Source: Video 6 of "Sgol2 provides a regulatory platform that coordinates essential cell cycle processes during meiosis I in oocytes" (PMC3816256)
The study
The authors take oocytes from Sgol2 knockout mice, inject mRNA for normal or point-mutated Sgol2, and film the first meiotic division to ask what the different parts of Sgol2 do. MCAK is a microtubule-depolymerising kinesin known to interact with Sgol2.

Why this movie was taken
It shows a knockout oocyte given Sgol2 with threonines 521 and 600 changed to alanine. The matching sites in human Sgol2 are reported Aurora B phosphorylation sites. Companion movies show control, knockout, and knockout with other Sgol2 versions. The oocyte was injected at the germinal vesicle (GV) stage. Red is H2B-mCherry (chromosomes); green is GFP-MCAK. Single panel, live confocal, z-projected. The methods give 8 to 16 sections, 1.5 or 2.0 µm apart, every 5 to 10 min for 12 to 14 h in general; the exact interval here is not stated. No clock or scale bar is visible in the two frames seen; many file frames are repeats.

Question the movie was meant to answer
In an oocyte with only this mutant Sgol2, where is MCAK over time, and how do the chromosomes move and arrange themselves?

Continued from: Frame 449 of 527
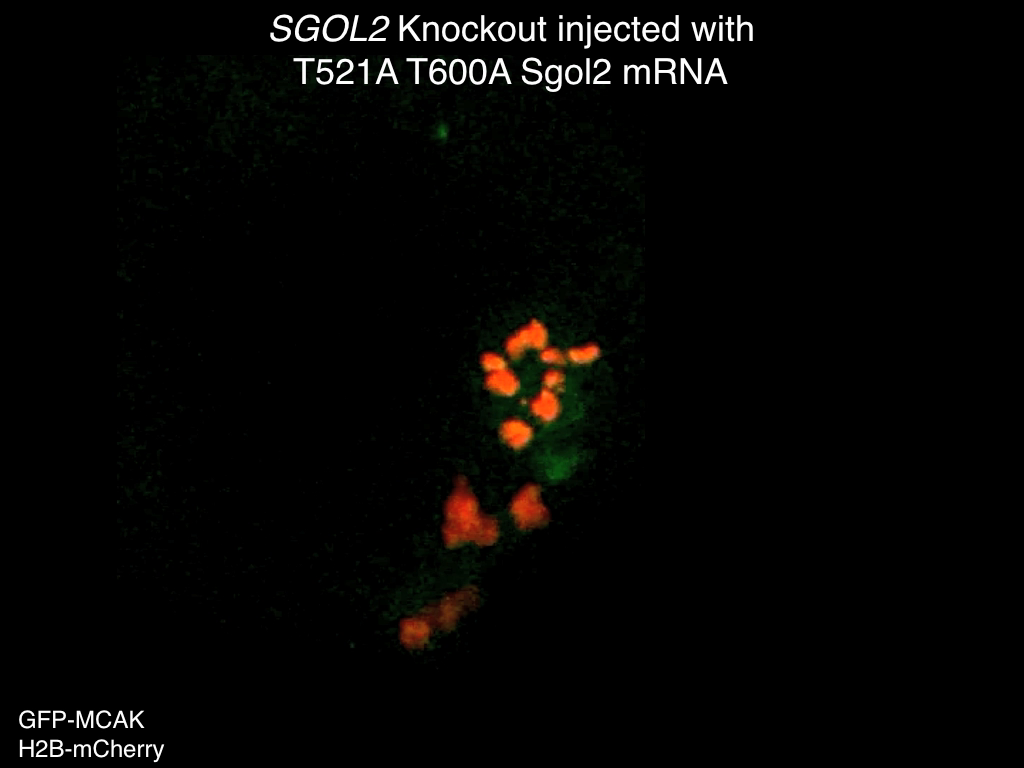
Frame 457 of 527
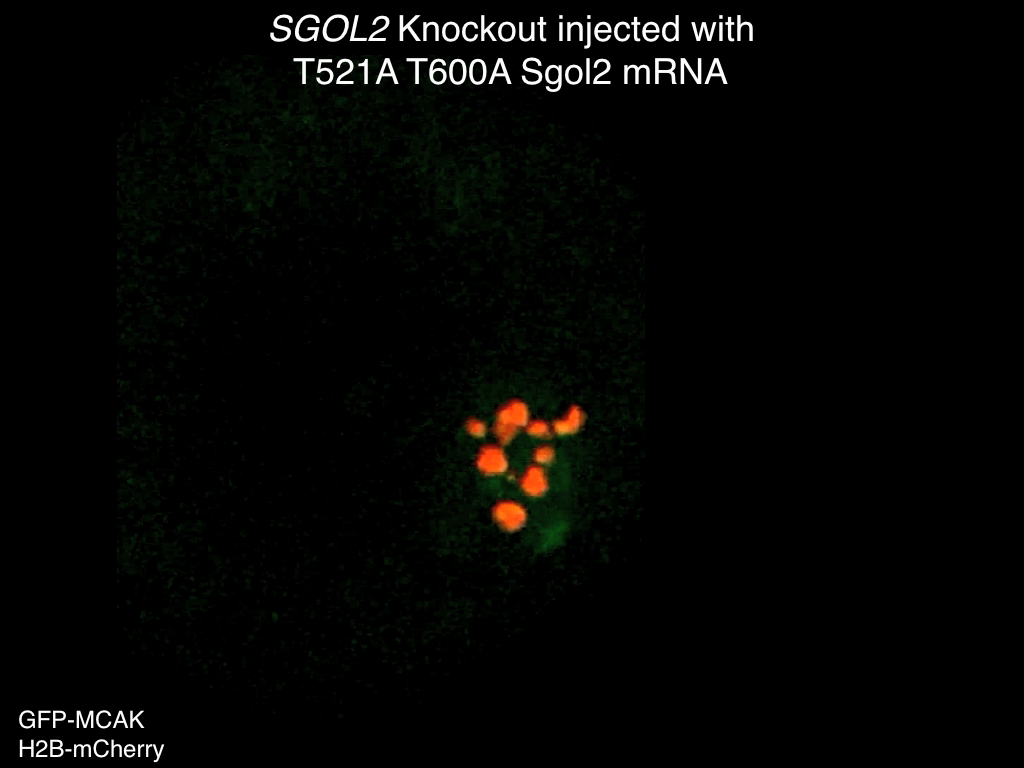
The chromosome set nearer the oocyte margin has very probably left the imaged depth, since condensed chromatin would not vanish this fast. It was already dim and blurred, and the shift of the remaining set would not by itself carry all of it out of the field. The remaining set now lies just inside the rim of the oocyte's faintly labelled cytoplasm, as the egg's own chromosomes should. The lost set was therefore probably in the polar body, which can roll over the oocyte surface, as I leaned at frame 385; a tilt of the whole oocyte could do the same.

The remaining set keeps its open ring almost unchanged, so its displacement is mostly cell movement. Only local rearrangement shows: one small piece has parted from a larger neighbour, perhaps pushed by new microtubules. It could be a single chromatid, but size cannot prove it, and no meiosis II plate has formed.

GFP-MCAK at the old midzone has shrunk and faded, which fits spindle remnants disassembling, while faint haze persists among the chromosomes. Even these sharp, separate pieces carry no distinct centromere foci.

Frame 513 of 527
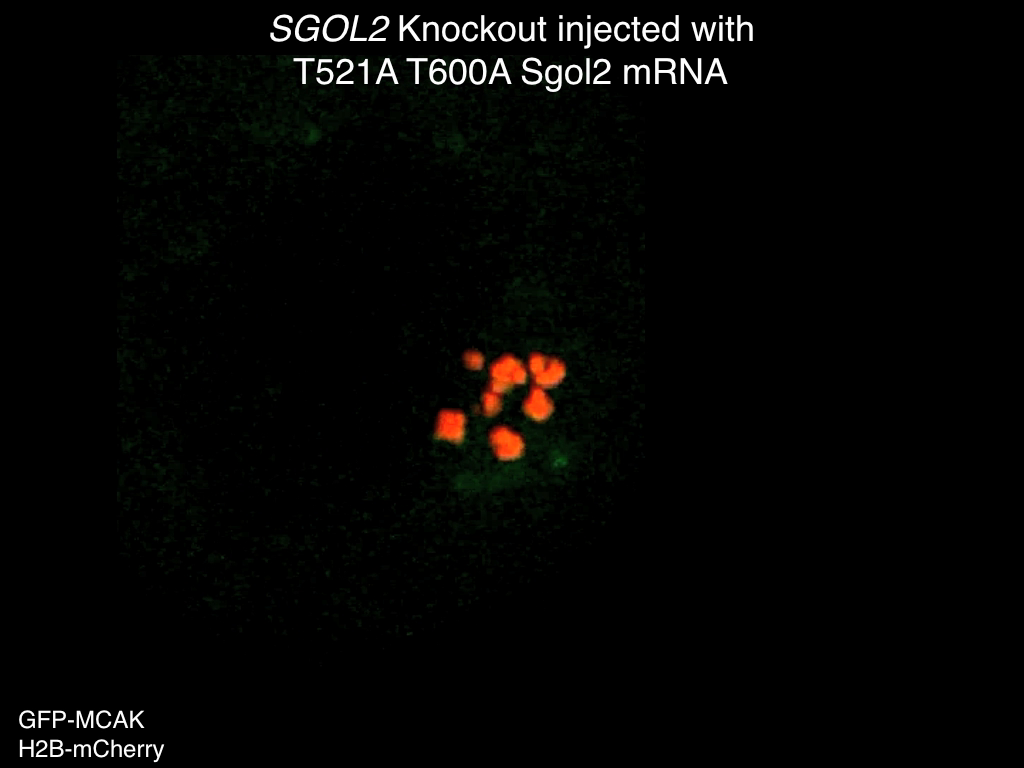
The remaining chromosome set has regrouped without building a meiosis II plate, so the oocyte is still between the first division and an organised second spindle. Two small pieces on the side nearer the old midzone joined larger neighbours, another moved close to the central group, and the ring gave way to a looser, shorter cluster. My comparison at frame 449 with outward pushing in early prometaphase therefore holds less well. One small piece stayed apart throughout.

Only seven to nine bodies can be told apart, where about twenty dyads would be expected, and most are as large as a whole bivalent was before anaphase or larger. Their notched, squarish or V-like outlines are therefore better explained by several chromosomes clumped together than by single dyads with splayed arms, though higher brightness may enlarge them somewhat. Sister cohesion remains unjudged. The rescued companion had by this stage spread its kept set into many distinct, evenly sized chromosomes.

The old midzone GFP-MCAK has shrunk to a small spot, possibly a midbody remnant, with haze now alongside rather than among the chromosomes. That fits the last spindle microtubules disassembling or rearranging. The partner set hasn't returned. MCAK follows the chromosome bodies evenly, without the sharp points that mark nearly every chromosome in the rescued oocyte after its first division, so centromere recruitment still appears absent.

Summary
In meiosis I, microtubules pull homologous chromosomes toward opposite poles while kinetochores correct wrong attachments, until separase releases arm cohesion. Frames are the only clock here; a new image appears about every eight. This oocyte kept its chromatin in a nuclear arrangement until about frame 31, then collapsed it within one imaging step, and had condensed bivalents by 81. Bivalents spread and regrouped through 145–209. By 273 some were stretched between two MCAK-rich zones, forming a rough band with stragglers. That band was lost by 337, perhaps partly because the spindle rotated. Two sets parted at 353, about 40 imaging steps after the collapse, without a tight plate first, and several chromosomes trailed. The sets compacted (385) while MCAK gathered at the midzone, forming a bar by 425 as both sets dispersed. The looser set, at the oocyte's edge, was probably in the polar body and left view by 457. The other stayed inside the oocyte and built no meiosis II plate by 513. Cytokinesis was never visible. The homologues therefore probably separated, but alignment was poor and chromosome clearance uneven.

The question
Largely answered for MCAK. GFP-MCAK stayed as haze around the chromosomes in a probable spindle region (81–337), then gathered at the anaphase midzone (361–433). Distinct centromere pairs never appeared, even on isolated bivalents at 209 and 273, the best tests. Weak signal does not explain this: at similar haze, the knockout given normal Sgol2 has chromosome-associated MCAK peaks over twice as bright, while the plain knockout matches this oocyte. Absence during anaphase (361–393) counts for little, since the rescued oocyte loses its foci then too; it regains them about six imaging steps after its sets part, and this oocyte does not. So recruitment fails when T521 and T600 cannot be phosphorylated, unless the mutant protein was poorly made or never reached centromeres, which is not shown. Chromosomes moved and stretched, but never held a tight plate, and separated with trailing chromosomes. Missing centromeric MCAK alone is unlikely to cause that: the plain knockout, also without foci, formed a band, and spermatocytes lacking Sgol2 align their bivalents (PMC2652116). One oocyte cannot settle it.

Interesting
1. MCAK concentrates in a bar between the separated sets (417–433). A similar bar forms in the wild-type control and in the knockout, so MCAK reaches the midzone without Sgol2. I am confident of the location, less so of the structure. Test: co-image tubulin and a midzone marker such as PRC1, in knockout and wild-type-rescued oocytes.

2. Anaphase starts without a visible tight plate (337–361), after about as many imaging steps as the control (about 40 against 45, if the intervals match). Bivalents may satisfy the checkpoint while poorly aligned, or oocyte checkpoint signalling may be weak. Moderately sure, because tilt could hide a brief plate. Test: film securin destruction and Mad2 with faster three-dimensional imaging, and check attachments by cold treatment.

3. After segregation the retained chromosomes form only seven to nine unequal bodies (457–513), most as large as a bivalent or larger, where about twenty dyads are expected. Most are probably clumps; the small ones could be dyads or single chromatids. Tiny specks with both H2B and MCAK also crossed the midzone (377–425) and may be chromatin fragments. Low confidence on identity, since projection prevents counting. Test: spread chromosomes at this stage, label centromeres and Rec8, and count chromatids.

